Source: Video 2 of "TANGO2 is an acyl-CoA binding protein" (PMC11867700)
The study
Mutations in the human TANGO2 gene cause metabolic crises, heart and muscle disease, often triggered by energy stress such as fasting. The authors ask where the TANGO2 protein sits in cells and what it does in lipid metabolism, using tagged normal and mutant versions in cultured human cells, plus biochemistry on purified protein.

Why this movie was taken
To film normal, full-length TANGO2 together with a lipid droplet marker, as the wild-type counterpart of a movie of a mutant version. Living HepG2 cells (human liver-derived line) were transiently cotransfected with TANGO2 isoform 1 fused to mScarlet (red) and GPAT4.hairpin-NeonGreen, a lipid droplet marker (green). Cells were incubated for 30 min with Hoechst-33342 to label DNA (blue, not evident in the first and last frames), then imaged by time-lapse confocal microscopy at 37°C in normal conditions. Single merged panel. No clock or scale bar is printed; frame interval and pixel size are not given.

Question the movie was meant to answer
How is the red TANGO2 signal distributed in living cells relative to the green lipid droplet marker, and does this relation change over time?

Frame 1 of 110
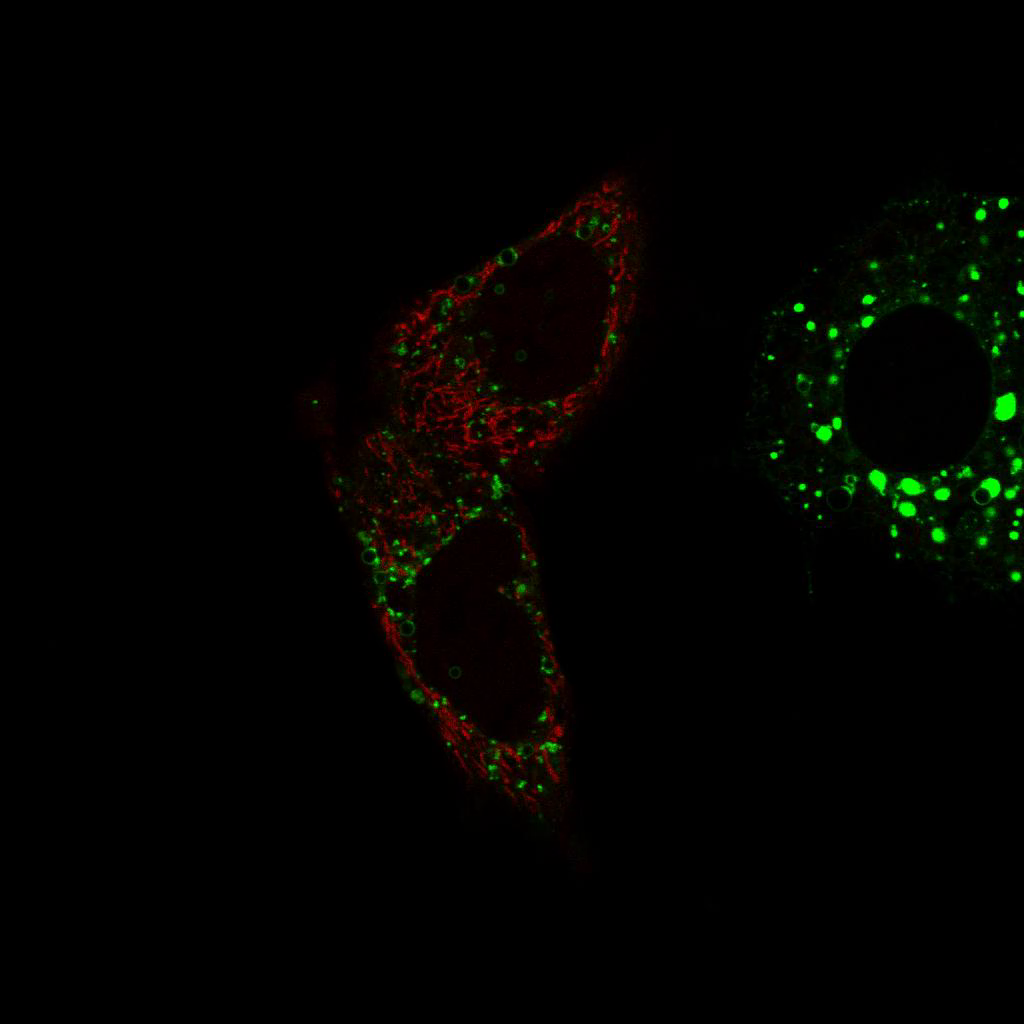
Hepatocyte-like HepG2 cells store neutral lipid in droplets, each a triglyceride and sterol ester core wrapped in a phospholipid monolayer. The GPAT4 hairpin inserts into that monolayer, and in other work it reaches droplets from the ER. Stored fatty acids can be released and burned in mitochondria, so contacts between the two organelles matter when fuel runs short. The experiment asks where wild-type TANGO2-mScarlet resides relative to these droplets, and whether that relation shifts in unstressed cells.

At the start, the two adjoining cells carry TANGO2 on a dense network of thin, winding threads that surrounds the nucleus and extends to the cell tips. This shape strongly suggests mitochondria, though no mitochondrial marker confirms it. Droplets lie among the threads, the larger ones as hollow rings because the hairpin coats only their surface; TANGO2 does not visibly encircle them. Several rings overlie the nuclear areas, perhaps nuclear droplets or droplets in nuclear folds.

The separate cell shows little or no TANGO2, probably from uneven transfection. Its hairpin fills large, saturated bodies beside a few true rings and faintly marks the nuclear rim, consistent with some ER pool. Those bodies may be packed droplets or overexpressed protein accumulations, so they are weak evidence about droplet size.

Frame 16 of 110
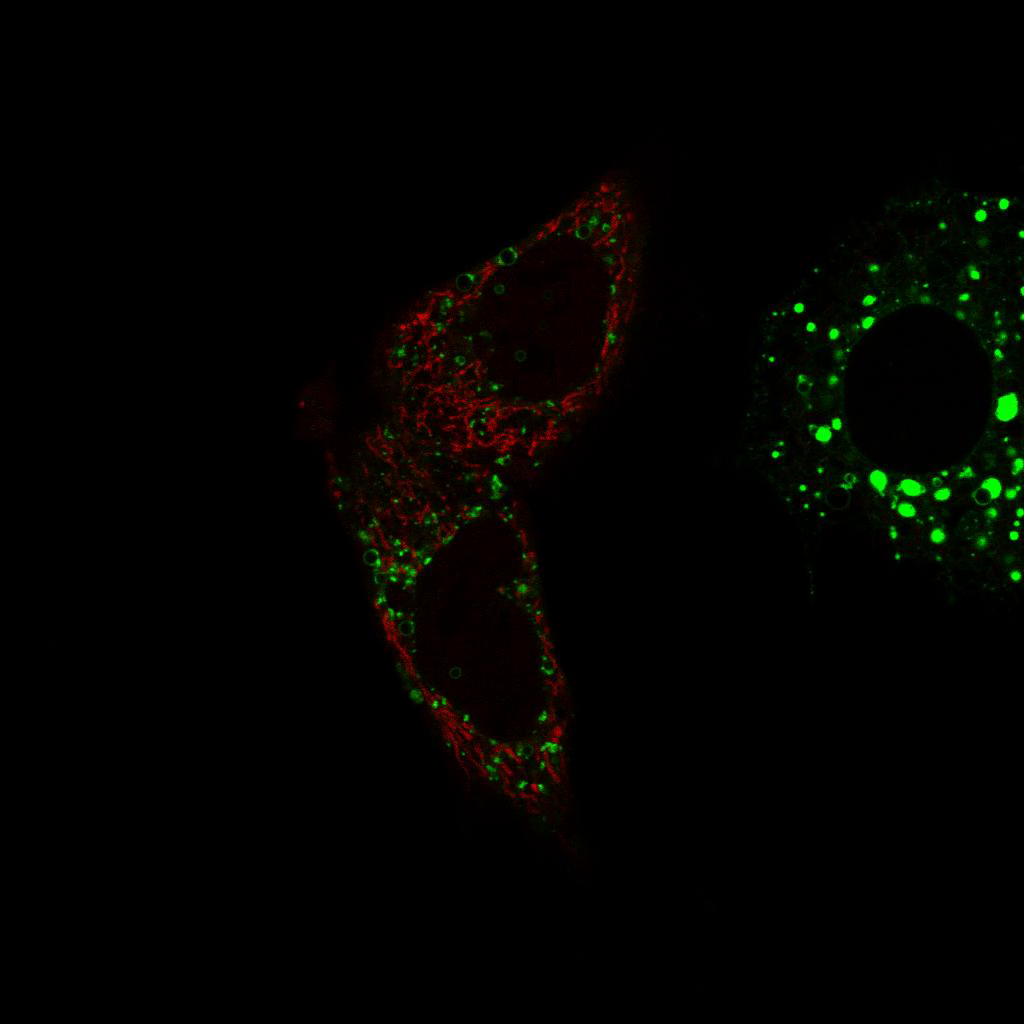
The TANGO2-bearing organelles keep rearranging while wild-type TANGO2 stays on them. In the two adjoining cells, individual threads bend and shift, most clearly in the dense region beside the upper nucleus, but the network still reaches the cell tips. Such movement fits mitochondria, which in other cells are pulled along microtubules and remodelled by fission and fusion. No single division or fusion can be followed here, and the threads have not collapsed.

The droplets move much less than the threads: roughly three quarters of the hairpin-marked spots remain close to their starting places, and the rest shift among the threads. A loose cluster of small droplets beside the upper nucleus keeps its arrangement while TANGO2-bearing threads curl around it, so this group is probably held in a pocket of the network or tethered to its neighbours. The larger rings barely move, and crowding by organelles probably limits them. TANGO2 still forms no visible coat around droplets, so the places where the two signals touch are better explained by neighbouring organelles than by recruitment to the monolayer.

The rings over the nuclei hardly move, so they are probably confined, though this cannot separate nuclear droplets from droplets in folds. The bodies in the separate cell keep their shapes and arrangement, with only slight drift.

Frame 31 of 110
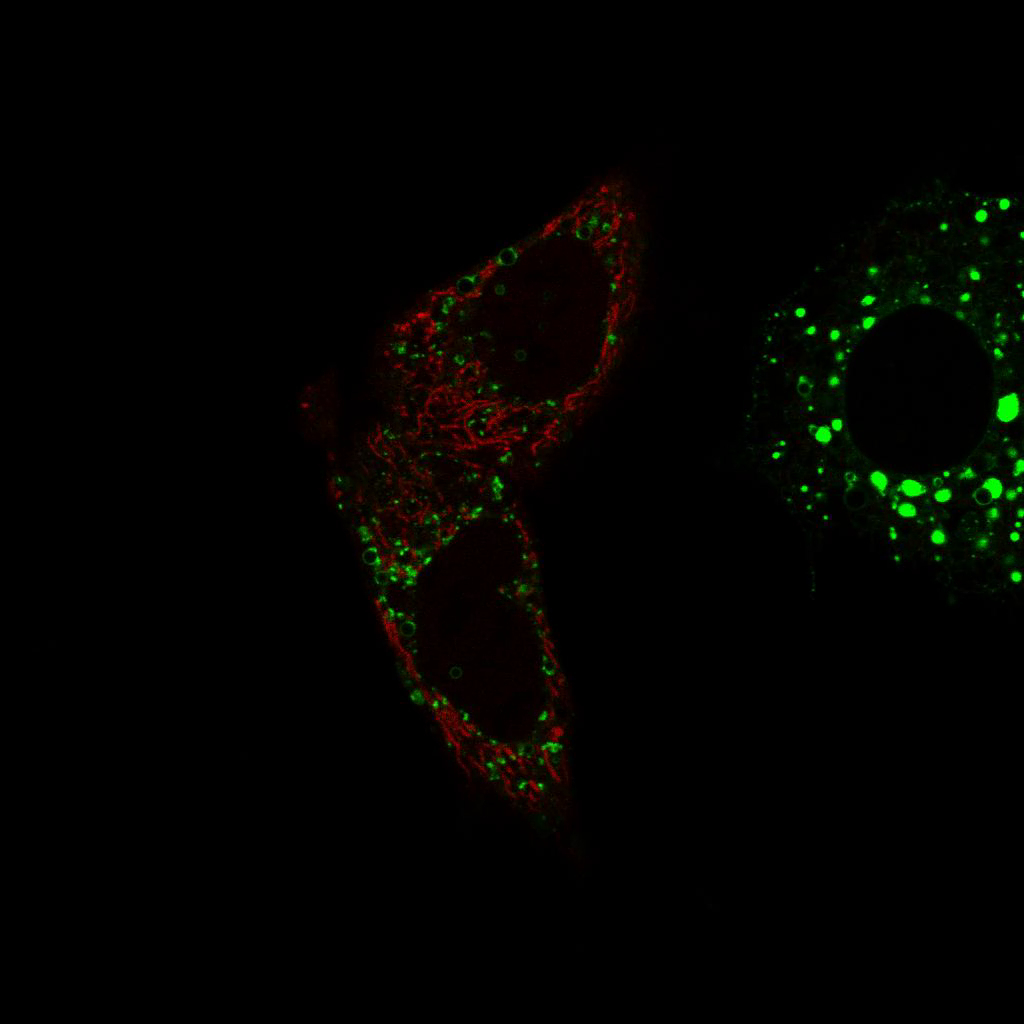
Wild-type TANGO2 stays on the same mobile, mitochondria-like network, which is still reorganising without collapsing. Beside the upper nucleus, several threads that were tangled now run longer and more nearly parallel in the focal plane. Transport along microtubules could align them, but bending into the plane would look similar, so this is not evidence of fusion. The enclosed cluster of small droplets holds its arrangement while threads re-form around it, and most other small droplets stay near their places. TANGO2 forms no visible coat on them; this favours proximity over recruitment.

In the cell lacking obvious TANGO2, the saturated hairpin bodies hold their shapes, but one large, weakly coated ring below the nucleus moves about three quarters of its diameter toward the neighbouring bodies, which also brings it somewhat closer to the nucleus. Nearly all of this happens early, then it almost stops. It may be a droplet pushed or towed by nearby organelles. Its rim keeps about the same brightness while its outline narrows slightly, as a small shift in depth would produce. A large ring is therefore not necessarily immobile, although those in the two TANGO2-expressing cells still move little.

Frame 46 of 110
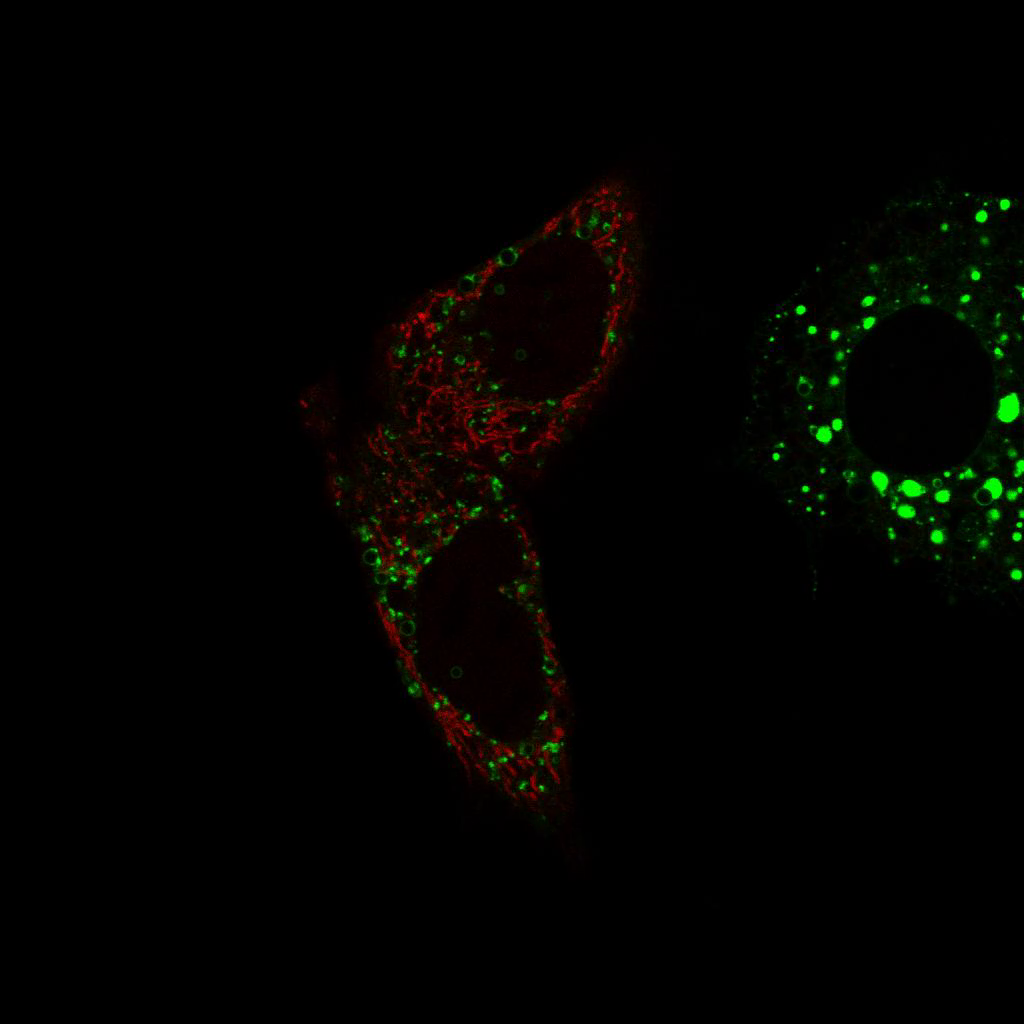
The TANGO2-bearing organelles keep rearranging, and the alignment seen earlier is partly lost: beside the upper nucleus, threads on the outer side of the mesh have become curved again, while a few still run side by side around the small droplet cluster. Reversible bending and local sliding explain this better than lasting elongation by fusion, and TANGO2 stays on the threads throughout. The network still reaches the cell tips, with no sign of general fragmentation.

Droplets remain separate neighbours. The clustered small droplets keep their places inside the moving threads, and most large rings stay nearly still. One ring at the upper cell's edge loses definition beneath a bright hairpin patch, which a small tilt or focus shift could produce without a change in coating. None gains a visible TANGO2 shell, and the rings over the nuclei stay fixed.

In the separate cell, the hairpin bodies hold their arrangement. The weakly coated ring has not stopped: it creeps about a third of its diameter farther, now mainly toward the nucleus, more slowly than before. Its narrowed outline persists, so it probably lies slightly off its widest level.

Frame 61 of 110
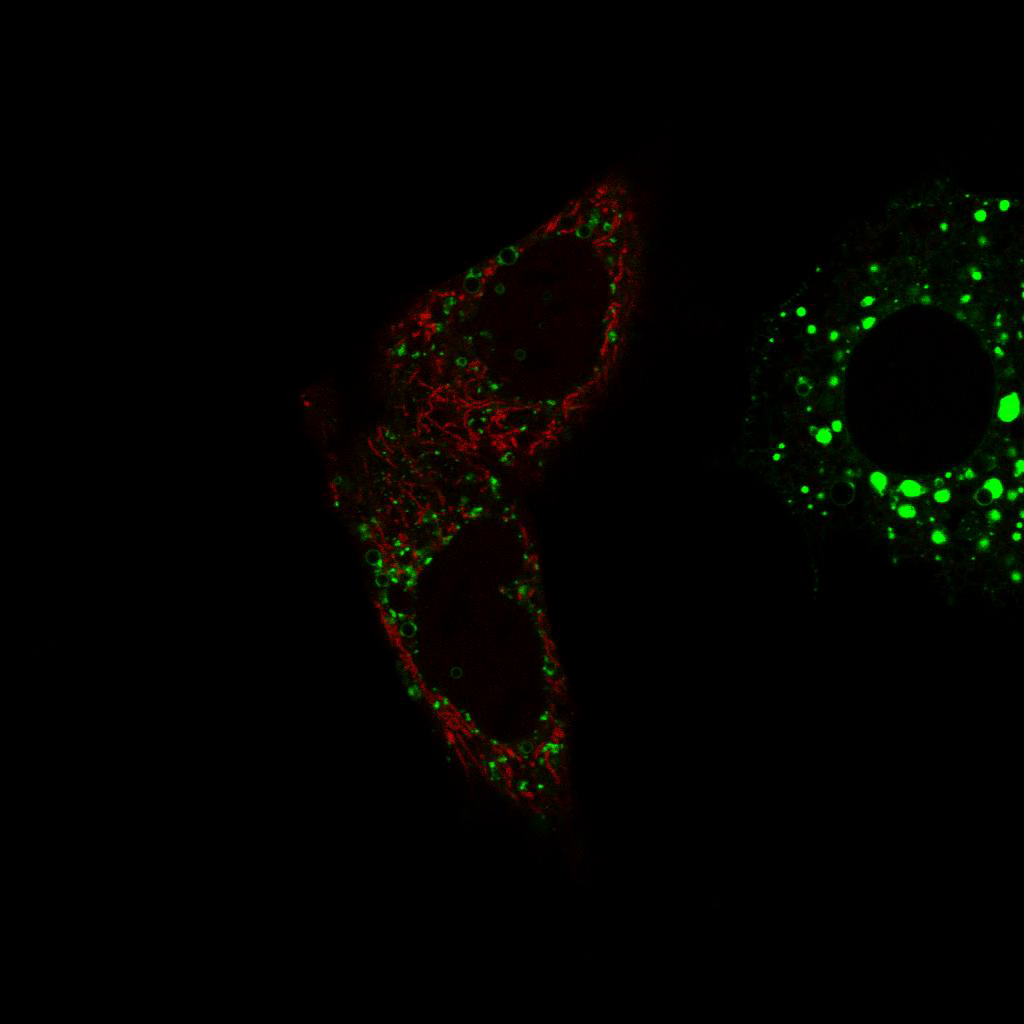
Lipid droplets in unstressed HepG2 cells can reverse direction: in the separate cell, the weakly coated ring below the nucleus drifts steadily away from the neighbouring hairpin bodies, covering roughly two thirds of its diameter and ending farther from the nucleus. The bodies beside it hold their positions, so the droplet itself moves, probably nudged or towed by organelles not labelled here. Its rim brightens and its outline widens again, which supports a return toward focus over a change in coating.

A ring at the upper cell's edge likewise regains definition, and a second, smaller ring becomes resolved on the far side of the bright hairpin patch attached to it. This is therefore a group of touching droplets, probably turning slowly. A ring beside the lower nucleus acquires a brighter rim, which a focus shift or a small abutting droplet could explain. TANGO2 forms no visible shell on any of these.

TANGO2 remains on the mitochondria-like threads, which are rearranged again beside the upper nucleus into a more open mesh with some straighter stretches. Threads near the lower cell's tip spread slightly. Neither change shows general fragmentation or a shift of TANGO2 toward droplets.

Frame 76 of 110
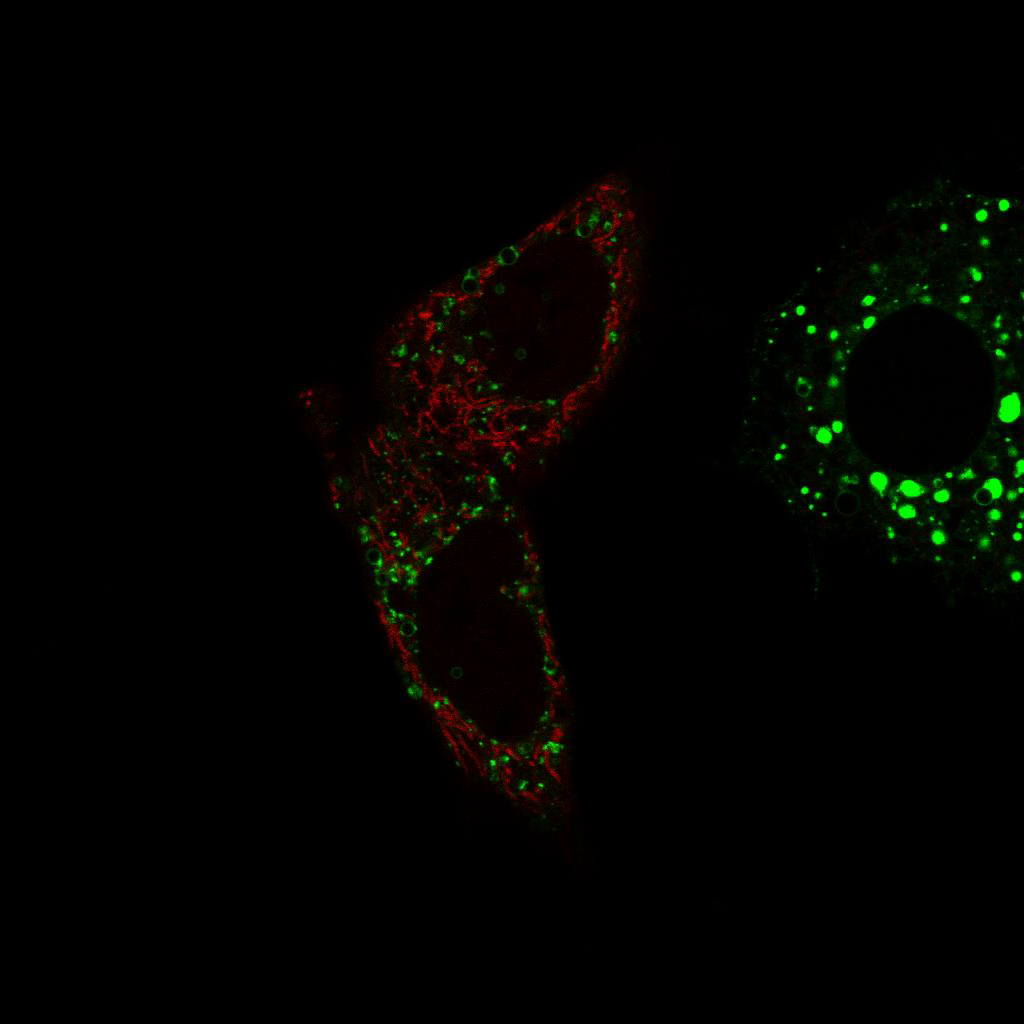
The mitochondria-like network keeps folding locally while TANGO2 stays on it. Beside the upper nucleus, winding threads become more curved and loop-like, with small droplets lying in the gaps. The small droplet cluster keeps its arrangement inside this changing mesh. Motor pulling and bending of flexible tubules probably reshape the threads; crossing threads could look joined, so the loops do not establish fusion. The network stays spread through both cells, with elongated threads still present at the lower tip.

Droplets keep their hairpin rims without gaining a visible TANGO2 shell, even where threads pass close by. The paired rings at the upper cell's edge stay together, and the nuclear rings remain fixed, consistent with confinement.

In the separate cell, the weakly coated ring follows a curved path: it first moves farther from the nucleus, then swings back toward the neighbouring bodies without nearing the nucleus, ending about half its diameter from where it began. Its rim dims while its width changes little, so a slight shift in focus is possible but not shown. The changing direction fits intermittent nudging or towing better than steady transport. Neighbouring hairpin bodies hardly move.

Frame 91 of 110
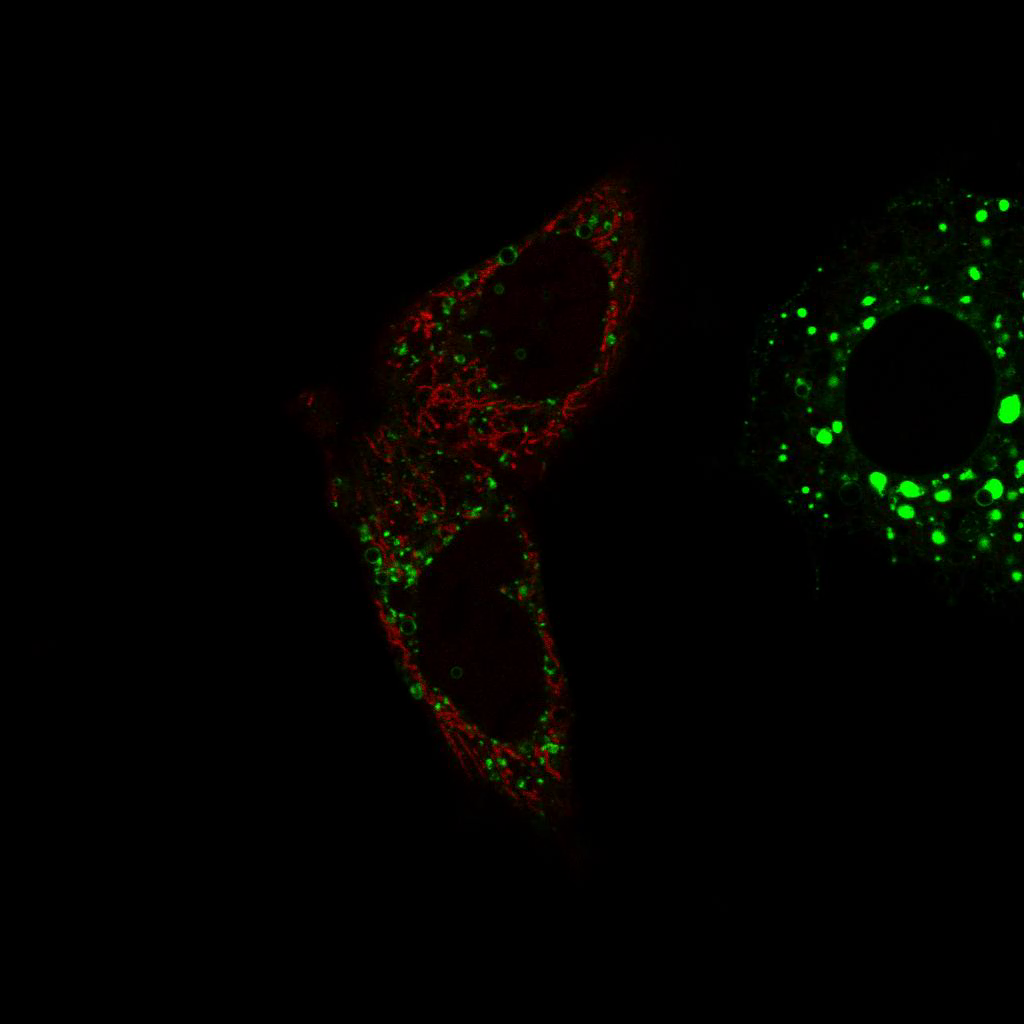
The TANGO2-bearing threads unfold from the loops they had formed beside the upper nucleus. The clearest loop opens early in the interval, and the threads then form a branched-looking mesh whose outline persists while its tips keep bending. Loops that come apart this readily were probably curved or crossing tubules, though fission of a closed ring remains possible. TANGO2 stays on the threads, and those in the lower cell's tip still run long and roughly parallel.

Droplets also rearrange without gaining a visible TANGO2 shell. At the upper cell's edge, the lower of the paired rings gives way early to a smaller ring joined by a bright hairpin patch to another small ring. Turning of a droplet group through the focal plane explains this better than one droplet splitting, while its larger neighbour and the nuclear rings hold still.

In the separate cell, the weakly coated ring swings toward the neighbouring bodies and then back toward the nucleus, ending about half its diameter away. Its rim becomes faint and its outline narrows, again consistent with back-and-forth nudging and movement in depth.

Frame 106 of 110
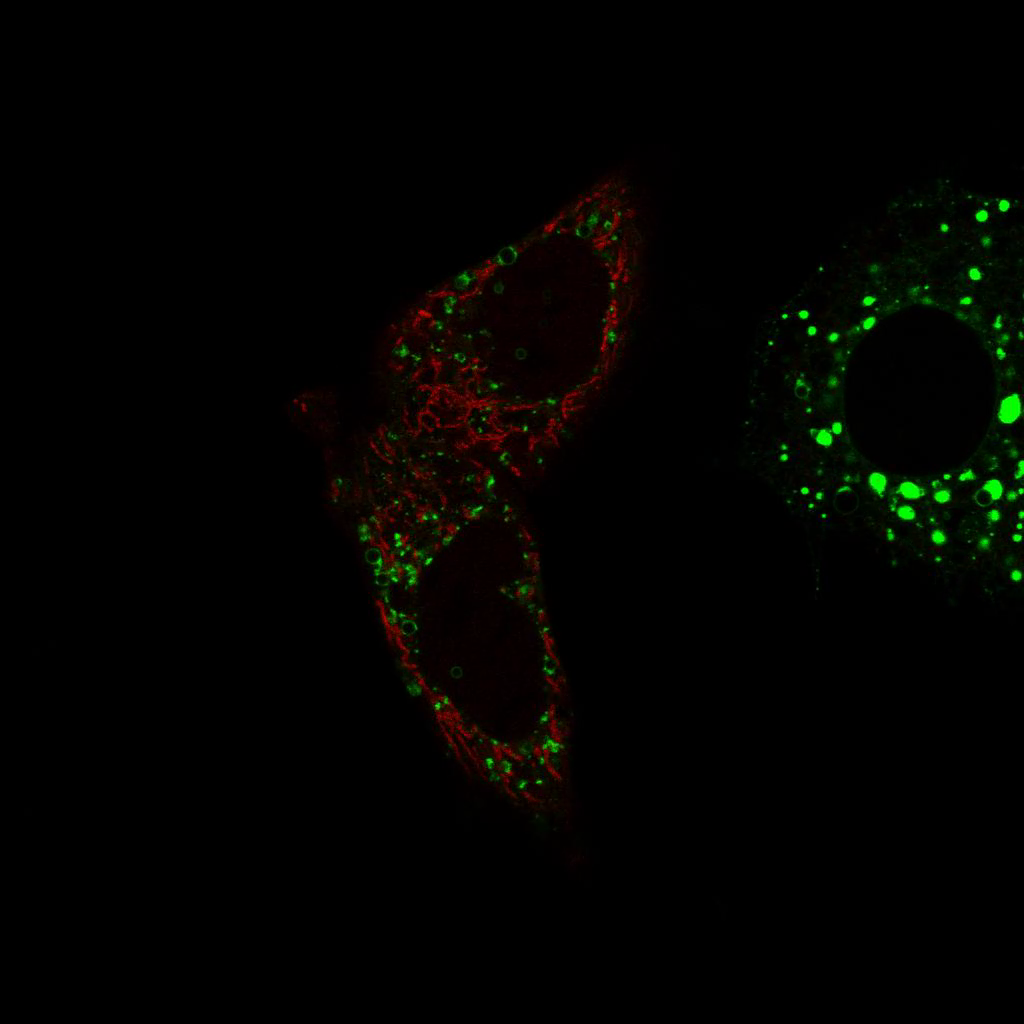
The mitochondria-like network bends back into curves beside the upper nucleus: threads of the branched mesh arc around open gaps again, and threads just below them line up into a longer, flatter run. Loops that form, open and re-form fit flexible tubules pulled and bent by motors better than stable fusion, though single junctions remain unresolved. TANGO2 stays on the threads throughout, and the lower cell's tip keeps its elongated ones.

At the upper cell's edge, the small droplet cluster draws into one more compact profile with a bright patch. Overlapping droplets turning through focus could produce this, so it does not show coalescence. No resolved droplet gains a TANGO2 shell, and the nuclear rings stay put.

In the separate cell, the weakly coated ring shifts slightly away from the nucleus and regains its outline and width late in the interval, strengthening the case that its fading was movement in depth rather than shrinkage or coat loss.

